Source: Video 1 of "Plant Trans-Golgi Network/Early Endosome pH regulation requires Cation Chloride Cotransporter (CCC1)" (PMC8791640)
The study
The authors ask where the ion transporter CCC1, which carries chloride together with cations across membranes, sits in plant cells and what it does there. They compare wildtype Arabidopsis thaliana with ccc1 knockout plants, using tagged proteins, fluorescent sensors and drug treatments.

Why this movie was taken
It is part of the description of where the tagged protein is found in living cells. CCC1 carries GFP at its N-terminus and is stably expressed from the EXP7 promoter, which is active in root-hair-forming epidermal cells. The plants are probably 6-day-old ccc1 knockouts carrying this construct, but the caption does not give the genotype. No treatment is mentioned. There is one panel, a single root hair lying horizontally, imaged by confocal microscopy through its centre plane; the GFP signal is shown in grey. The printed clock runs from 0 to 88 s, about 2 s per distinct frame. Scale bar 10 µm.

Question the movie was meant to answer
Where in the root hair is the GFP-CCC1 signal, and how does it behave over time?

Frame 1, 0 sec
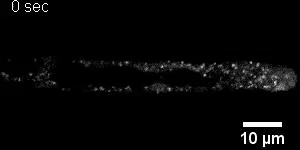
A root hair is a single epidermal cell that elongates only at its tip. Actin-myosin transport normally streams organelles along the shank, while secretory vesicles gather at the apex, fuse, and deliver membrane and wall material; endocytosis retrieves the excess. Turgor, which depends on ions stored in the large central vacuole, drives expansion. CCC1 moves chloride together with cations, so the membrane it occupies determines which compartment it can regulate, and GFP-CCC1 reports that location here.

At the start, the hair is clearly polarised. Cytoplasm fills roughly the last 20 µm, and behind it the vacuole, seen as an unlabelled lumen, squeezes the cytoplasm into thin cortical strands that thicken locally. A second mass of labelled cytoplasm crosses the hair about 60-67 µm behind the apex, closing off the lumen at its rear; it is a broad bridge or perhaps cytoplasm around the nucleus, which is not marked. GFP-CCC1 sits in discrete puncta through all these regions and merges into a denser haze in the apical dome, strongest against one flank, where vesicles too small and crowded to resolve probably accumulate. No continuous line marks the plasma membrane or the tonoplast, which argues for mainly endomembrane residence, though a weak membrane pool could be missed, especially beside the bright flank. The puncta could be trans-Golgi network/early endosomes, Golgi or other endosomes; shape alone cannot decide. One frame also cannot show whether they move or whether the hair is growing, which the following seconds will test.

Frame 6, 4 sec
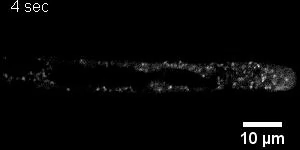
The vacuole-cytoplasm border behind the tip is being remodelled, and the GFP-CCC1 compartments move with the cytoplasm. Over 4 s a signal-poor gap about 2-3 µm wide opens at the rear of the subapical cytoplasm, leaving a short column of puncta between it and the main vacuolar lumen. The gap is probably a vacuolar lobe pushing forward or sliding into the focal plane, with the column as a thin cytoplasmic bridge; another organelle that excludes the label is possible, since the tonoplast is unmarked.

Many subapical puncta cannot be matched even across 2 s, consistent with rapid actomyosin-driven transport, though some movement is out of focus. A few hold position, including one at the vacuole's edge, so mobility is mixed: perhaps tethered organelles beside moving ones. The apical haze persists, so that region stays rich in labelled membrane. The tip does not visibly advance, but normal growth would add only about 0.1 µm in this time.

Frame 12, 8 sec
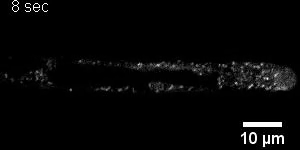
Cytoplasm carrying GFP-CCC1 compartments refills the gap behind the subapical zone: faint signal appears by 6 s and several puncta occupy it by 8 s. The opening was therefore brief, better explained by a small vacuolar lobe or strand shifting through the focal plane than by sustained vacuolar advance. The column bordering the main lumen stays put, so the cytoplasm-vacuole boundary itself is fairly stable.

The labelled compartments keep moving at different rates. Subapical puncta rearrange between frames, some appearing as short streaks, perhaps tubular or moving during the scan, while one cortical punctum far back in the shank creeps tipward only about 0.6 µm in 4 s.

A bright compartment in the apical dome at 4 and 6 s is gone from this plane by 8 s, leaving the last 5 µm or so almost uniformly hazy. This resembles the vesicle-rich clear zone of growing hairs, from which larger organelles are mostly excluded, though growth remains undetectable.

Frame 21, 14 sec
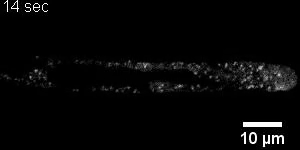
The hair is reshaping the cytoplasm that bridges the front of its vacuole. At 10 s a narrow gap briefly reappears ahead of the column of GFP-CCC1 puncta. By 12-14 s the column has given way to an oblique strand running from one cortical layer into the subapical cytoplasm, with signal-poor space beside it that is probably vacuolar lumen. My earlier reading of a fairly stable boundary held only for those few seconds. Actin-supported strands probably slide and merge here as the tonoplast deforms, though a shift through the focal plane could contribute.

Compartments in the adjoining cortical strand move at different speeds: one at the vacuole's edge creeps rearward about 0.2 µm/s, while a brighter one, if it is the same throughout, travels rearward near 1 µm/s, suggesting myosin-driven transport. The opposite cortical thickening stays put while its puncta rearrange, so it may be an anchored cytoplasmic pocket. The apical haze persists.

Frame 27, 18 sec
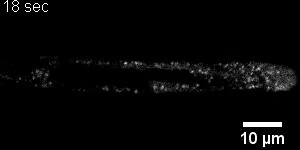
Cytoplasm along one side of the shank is streaming rearward in bulk, carrying its GFP-CCC1 compartments. The bright compartment noted at 14 s, now with neighbouring puncta, moves back about 5 µm in 4 s (roughly 1.25 µm/s). The thickened patch around it shifts the same way and the strand it leaves thins, which supports actomyosin streaming that drags cytoplasm along with organelles.

Nearer the tip, puncta in the oblique strand also retreat, but slower: about 0.2 µm/s at the vacuole's edge and 0.3-0.4 µm/s farther forward. They cluster as a signal-poor gap reopens ahead of them by 18 s, so the strand's link to the subapical cytoplasm is being remodelled or is leaving the focal plane.

The opposite cortical pocket keeps its rear edge, strengthening the idea of anchoring; a compartment inside may creep tipward. The apical punctum seen at 14 s is gone, leaving a hazy dome, so larger compartments seem to visit it only briefly.

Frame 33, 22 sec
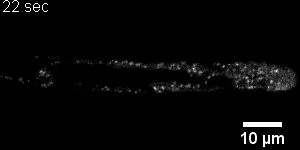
A rounded compartment that excludes GFP-CCC1 opens between the subapical cytoplasm and the main vacuole, widening through 20 s into a lumen about 6 µm long and 3 µm deep by 22 s. It is probably a vacuolar lobe or small vacuole entering or swelling in this plane; its rapid appearance makes a nucleus less likely. The oblique strand has become a thin arc of puncta along the lobe, so its link to the subapical cytoplasm narrows but is not severed. The punctum at the main vacuole's edge still retreats at about 0.2 µm/s; other puncta, creeping rearward at a similar rate several micrometres nearer the tip, mark the lobe's rear. GFP-CCC1 thus outlines the inner side of this lumen with separate compartments, not a tonoplast-like line. Only along the cortex beneath it does a faint band run on between puncta, which thin or out-of-focus cytoplasm, or a weak membrane pool, could give.

Along the shank, the streaming group moves only about 2.5 µm farther rearward, at roughly 0.6-0.7 µm/s, half its speed before 18 s, while the opposite pocket stays nearly in place. Bright puncta reappear about 5 µm behind the apex, and the extreme tip stays hazy.

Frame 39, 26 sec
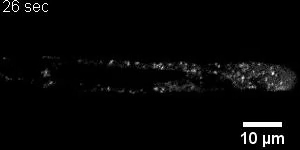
The compartment in front of the main vacuole, which excludes GFP-CCC1, persists and shifts its rear margin about 1.3 µm backward. The arc of puncta along it breaks up by 24 s, and by 26 s a short column of compartments crosses from one cortical layer toward the other at its rear. A thin cytoplasmic partition therefore probably still separates this compartment from the main lumen. Its persistence favours a real vacuolar lobe over a passing focal artefact, although fusion or an out-of-plane connection cannot be judged.

The rearward stream has nearly stalled: puncta that can probably be matched from 24 to 26 s drift only about 0.3 µm/s, so transport in this strand is intermittent, perhaps because motor engagement or the actin tracks change. The opposite pocket keeps its bright rear edge but becomes hazier and slightly bulges into the lumen, which fits an anchored pocket whose contents reshuffle.

Near the tip, one compartment stays about 6 µm behind the apex while the dome ahead remains hazy, and no growth is detectable.

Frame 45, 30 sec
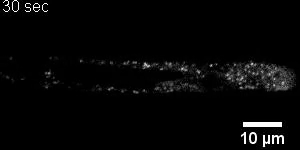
Rearward streaming restarts in the cortical strand that had nearly stalled, carrying GFP-CCC1 compartments out of the region beside the vacuolar lobe. The brightest cluster moves about 3.5 µm back in 4 s, while a compartment farther forward goes from roughly 0.3 to 1 µm/s by 30 s. Another, first seen next to the subapical cytoplasm, travels about 4 µm along the lobe into this strand. The pause therefore did not reflect lasting loss of the route; renewed actomyosin transport is likely, though neither actin nor motors are labelled.

Behind the lobe, cytoplasm thickens the thin partition, joining the strand to the opposite pocket as the main vacuole tapers toward it. The lobe is now rounded, with faint GFP-CCC1 signal arching over it; this could be out-of-focus cytoplasm and is not enough to show tonoplast residence.

The pocket keeps its rear edge but loses its brightest compartments there. Small puncta reappear about 3-4 µm from the apex. The haze in the outermost 1-2 µm of the dome dims by about a fifth while the haze just behind it brightens slightly, so vesicles there may be thinning out or the extreme tip may be tilting out of focus. The tip does not visibly advance.

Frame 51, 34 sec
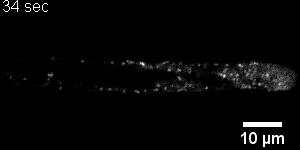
The cytoplasmic partition behind the vacuolar lobe is pulled apart as its GFP-CCC1 compartments are carried off in opposite directions. At 32 s puncta still line the lobe's rear from cortex to cortex. By 34 s only scattered ones remain, and the lobe and the tapering main vacuole nearly meet through a narrow gap. The two lumens may be connecting, but an unlabelled tonoplast could still separate them.

On the streaming side, compartments from the partition move rearward at about 1 µm/s, while the brightest cluster ahead of them on this route slows to roughly 0.2 µm/s. Near the lobe, one cortical punctum accelerates rearward from about 0.5 to 1 µm/s, away from a neighbour that hardly moves. Streaming is therefore regulated locally, perhaps by tethering or differing motor engagement. At the front of the opposite pocket, a bright compartment, if it is the same one, moves about 2 µm tipward in 2 s, hinting at actin tracks of opposite polarity.

Far back, the broad bridge that closed the lumen now holds well under half the signal it had at the start and creeps tipward at about 0.2 µm/s, so its cytoplasm is draining or leaving focus. Subapical cytoplasm pushes a wedge of puncta about 1.5 µm back into the lobe. The outermost apex stays dim in front of a persisting haze, without detectable growth.

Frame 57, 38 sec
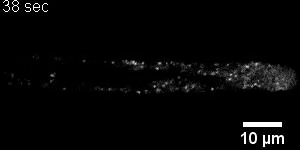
Subapical cytoplasm rebuilds a bridge to the rearward-streaming cortical strand. The wedge that had begun to enter the vacuolar lobe lengthens into a tongue of GFP-CCC1 compartments, its leading end advancing about 5 µm in 4 s (roughly 1.2 µm/s, a streaming speed) until it reaches the strand by 38 s. Actin-guided flow probably pulls it out, displacing the lobe toward the opposite cortex. The lobe now faces the main vacuole through a signal-poor channel between the tongue and the pocket, which strengthens the case for a connection, though the unlabelled tonoplast still leaves it unproven.

Two cortical compartments beside the tongue stay put, so tethered and streaming organelles coexist within a few micrometres. Across the cell, one compartment beneath the lobe moves steadily tipward at about 0.4 µm/s, firmer evidence for two-way transport. The brightest cluster in the strand speeds up again to about 0.6 µm/s. The dome loses its bright puncta, and its outermost 1-2 µm is dimmest at 36 s, less than half as bright as the haze behind, before beginning to recover by 38 s. Tip growth remains undetectable.

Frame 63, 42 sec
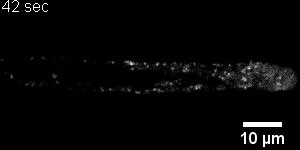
The bridge rebuilt by 38 s was short-lived. Its GFP-CCC1 compartments stream on into the cortical strand at about 1.4 µm/s from 38 to 40 s, leaving a sparse stretch 3-4 µm long behind them. The tongue was therefore probably a batch of organelles and cytoplasm in transit rather than a lasting strand. Three compartments at the front of the subapical cytoplasm follow at only about 0.4 µm/s, keeping their arrangement, which suggests that they are carried or held together. The bright cluster farther back nearly stalls and cortical neighbours stay put, so speed is still set locally.

On the opposite side, two compartments at the pocket's front move tipward at roughly 0.6 µm/s and draw together, supporting countercurrent transport. The pocket flattens and loses bulk, so it is less firmly anchored than I suggested, and the signal-poor channel between lobe and main vacuole widens. A bright punctum reappears about 4 µm behind the apex, and the outermost apex regains much of its haze, without detectable growth.

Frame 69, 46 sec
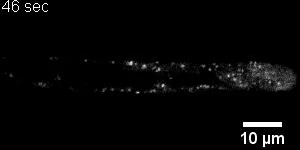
The vacuole now reaches the subapical cytoplasm almost unobstructed. After the tongue drained away, the cytoplasm withdraws to a rounder front edge, and the former lobe and main vacuole look like one signal-poor lumen. A punctum appears in mid-lumen by 46 s, so a thin cytoplasmic strand may still cross it; continuity of the tonoplast remains unproven.

The three front compartments lose their formation: the rearmost still retreats, but at only about 0.2 µm/s, while a brighter one, if matched correctly, stops retreating. They were therefore probably not tightly tethered together. A separate compartment in the adjoining cortical layer creeps rearward at about 0.4 µm/s. Farther back in this strand, the brightest cluster stays stalled while bright compartments occupy the stretch just tipward of it, hinting at local congestion.

On the opposite side, the front group moves tipward at about 0.4 µm/s and strings out into separate puncta. A group far back in the shank also moves tipward, near 0.7 µm/s, so the countercurrent extends along the hair. Between them, the pocket's contents gather into a compact knot and cortical neighbours stay still. The apical haze persists without detectable growth.

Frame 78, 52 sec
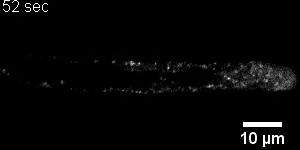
GFP-CCC1 compartments are moving both ways within the same cortical strand, so direction is not set simply by which side of the hair they occupy, as my countercurrent picture implied. Beside the vacuole, a bright compartment, probably the same one throughout, moves rearward about 3.6 µm in 6 s, accelerating from roughly 0.3 to 0.85 µm/s and consistent with stronger motor engagement. Far behind it, another moves tipward at about 0.4 µm/s. Between them the brightest cluster remains stalled, perhaps where actin tracks of opposing polarity meet.

Across the hair, the front group moves tipward at about 0.35 µm/s and reaches the subapical cytoplasm, returning organelles there; the group far back slows to roughly 0.2 µm/s. The knot in the pocket breaks into dimmer puncta, although some may leave focus. The mid-lumen punctum persists, drifts rearward and gains faint neighbours by 52 s, strengthening the case for a thin transvacuolar strand. The apical haze persists without detectable growth.

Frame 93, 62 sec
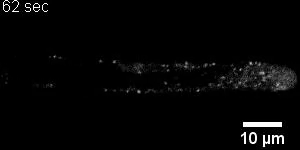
A fresh batch of GFP-CCC1 compartments streams rearward along the vacuole-facing side of the cortical strand. From 52 to 58 s its leading members, if matched correctly, cover about 7 µm at 1.0-1.4 µm/s, and the strand bulges into the vacuole as they pass. They arrive beside the brightest cluster, which has stayed stalled. Moving cytoplasm thus slides past fixed organelles, so local tethering explains the stall at least as well as opposing tracks. By 62 s the cluster has lost its bright members, leaving a diffuse patch: they dispersed or left focus.

The probable transvacuolar strand is transient: puncta cross the lumen obliquely at 56 s, but by 58 s only one clear punctum remains off the cortex. It slows and parks near the opposite layer, where tipward flow has largely quieted and two bright puncta barely move. Three puncta also hold still at the cortex 10-12 µm behind the apex from 58 s. The dome stays hazy, without measurable growth.

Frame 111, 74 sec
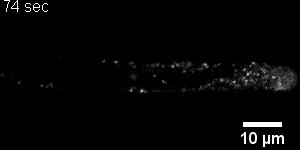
The hair rebuilds a cytoplasmic bridge across its vacuole, then thins it within seconds. GFP-CCC1 puncta re-enter the lumen at 64 s, and by 66-68 s they form an oblique strand between the cortical layers. Only a few compartments remain in it at 72-74 s, one almost stationary from 70 s. The strand is probably actin-supported cytoplasm sheathed by tonoplast, though it may partly leave the focal plane.

Bulk rearward streaming has largely ceased: bright compartments in the formerly streaming layer shift little from 70 to 74 s. Far back on the same side, a compartment, if matched correctly, moves tipward at about 0.3 µm/s, rising to about 0.65 µm/s by 72 s, further evidence that side does not dictate direction. Opposite, the brightest cortical compartment creeps tipward at only 0.07 µm/s as its layer thins.

The lumen extends tipward along one side, leaving a tapering cytoplasmic ramp on the other. Within the dome the haze stays brightest against one flank about 4 µm behind the apex, as it has since the start, so the membrane pool there is lopsided rather than centred; a distinct punctum sits beside that flank from 66 s. Growth remains undetectable.

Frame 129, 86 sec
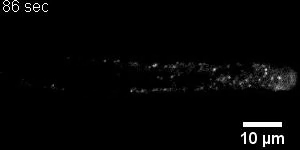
The vacuolar lumen pushes into the subapical cytoplasm along one side, squeezing it into a tongue toward the cell's middle. The lumen's front advances about 3-5 µm, mostly by 80 s, and then nearly stops. The tongue's rear edge meanwhile creeps away from the tip, at about 0.3 µm/s from 78 s, until it almost meets the adjoining cortical strand. Actin-guided flow probably reshapes cytoplasm and tonoplast together.

In that strand, one bright GFP-CCC1 compartment moves rearward about 3 µm from 78 s, while another farther forward moves tipward at about 0.3 µm/s, again showing mixed direction within one layer. The opposite layer refills with a row of puncta. A few compartments stay in the lumen, so a sparse transvacuolar strand probably survives.

A punctum about 4 µm behind the apex, probably the same one throughout, lasts all 12 s and drifts only about 0.15 µm/s. Larger compartments can therefore linger there, contrary to my earlier suggestion of brief visits. The haze shifts forward: the outermost 1-2 µm of the apex rises from about four fifths as bright as the haze behind it to slightly brighter, consistent with vesicles gathering at the extreme tip. GFP-CCC1 still forms no continuous plasma-membrane or tonoplast line, and the tip does not visibly advance.

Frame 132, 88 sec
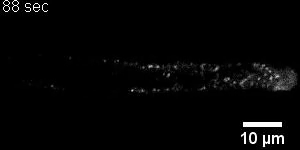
GFP-CCC1 compartments keep moving both ways within one cortical layer as the movie ends. The bright rearward compartment travels another 1 µm or so in 2 s (about 0.5 µm/s), while the one nearer the tip continues tipward at roughly 0.25 µm/s. In the lumen, a compartment, if matched correctly, shifts almost 1 µm rearward and toward this layer, while fainter companions vanish, so the probable transvacuolar strand is still rearranging or leaving focus. The tongue's bright core loosens, with only faint signal linking it to the cortex.

The apical haze and its lingering punctum persist. Across 88 s the tip's net shift is only about 0.2 µm, less than the wobble of its apparent edge, whereas wildtype Arabidopsis hairs averaging 1.3-1.5 µm/min elsewhere (PMC3792037) would add about 2 µm. This hair is therefore probably growing slowly or has paused despite its tip-focused membrane pool.

Mobile puncta without continuous plasma-membrane or tonoplast labelling place most detectable GFP-CCC1 in endomembranes. Later work describes CCC1 in TGN/early-endosome puncta of root epidermal cells, exporting chloride and potassium from their lumen (PMC12363952), which fits these compartments; this movie has no marker to confirm it.

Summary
A root hair elongates at its tip by combining turgor from its vacuole with vesicle delivery along actin. The membrane that CCC1 occupies decides which compartment's chloride and cations it can regulate. GFP-CCC1 marked motile puncta in the subapical and cortical cytoplasm and a dense apical haze, probably crowded vesicles, throughout 0-88 s. The haze was always strongest against one flank; its outermost 1-2 µm dimmed by about a third between 22 and 36 s and recovered by 44 s, through vesicle redistribution or a tilt out of focus.

Compartments streamed rearward at about 1.25 µm/s by 18 s, nearly stalled at 24-26 s, restarted by 30 s, and surged again at 52-58 s. Others moved tipward or stayed still, and by 52 s both directions were clear within one cortical layer. Actomyosin transport is the likely driver, though neither actin nor myosin was labelled.

The vacuole was remodelled alongside. A broad cytoplasmic bridge about 60-67 µm behind the apex crept tipward from about 16 s, thinned, and no longer crossed the hair by 56 s. Nearer the tip, a probable lobe opened by 22 s, a cytoplasmic bridge formed by 38 s and drained by 42 s, and an oblique strand crossed the lumen at 66-68 s. From 74 to 86 s the lumen pushed into the subapical cytoplasm. The tip's net shift was about 0.2 µm, within its wobble.

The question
GFP-CCC1 lies mainly in mobile puncta throughout the cytoplasm and in a tip-focused haze. The movie answers the behaviour part clearly: the puncta stream, pause, move both ways and cross the vacuole in strands (18, 34, 52 and 88 s), while the haze persists.

It answers location only partly. No sustained plasma-membrane or tonoplast line appears, even where the lumen is bare; only a faint cortical band shows beneath the lobe around 22 s, which thin cytoplasm could give. This favours endomembranes. Later work describes CCC1 in TGN/early-endosome puncta (PMC12363952), but Golgi or other endosomes would look similar here without markers. A weak surface pool could be missed, especially at the bright flank of the dome. The rear of the hair fades by roughly 80-90% while the dome loses only about 10%, so focus or cytoplasm is changing there and late absences at the rear mean little. The caption does not establish genotype, and this is one hair with promoter-driven expression.

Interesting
1. The vacuole invades the subapical cytoplasm, which filled about 20 µm at 0 s but is broken up by lumen at 88 s, while the tip stays put. Vacuoles approach the tip when actin is disrupted in other hairs (PMC3792037), so growth may be slowing; the persistent apical pool argues against full arrest. Confidence is low because focus could shift. Test with a tonoplast marker, z-stacks and longer growth tracking.

2. The apical GFP-CCC1 haze persists without detectable growth, and is brighter at the extreme apex at 84-88 s than before. A TGN-linked Rab in the apical dome disappears from the tips of mature, non-growing hairs (PMC4180857), so this hair may be growing slowly or pausing rather than finished. The persistence is clear; the meaning is uncertain. Test by photobleaching the apex, with FM4-64 uptake and an exocytosis marker, in growing and arrested hairs.

3. Labelled compartments move both ways within one layer, and at 52-58 s a batch streams past a stalled cluster about 42 µm behind the apex. Rearward transport slows there, while puncta farther back in the same layer creep tipward. Actin bundles of opposite polarity have been proposed for the two sides of the cell periphery and for periphery versus centre in root hairs (PMC3953408); meeting tracks or local tethering could explain the stall. Mixed motion is fairly certain; mechanism is not. Test with faster imaging alongside labelled actin and TGN or ER markers, and with latrunculin or myosin mutants.

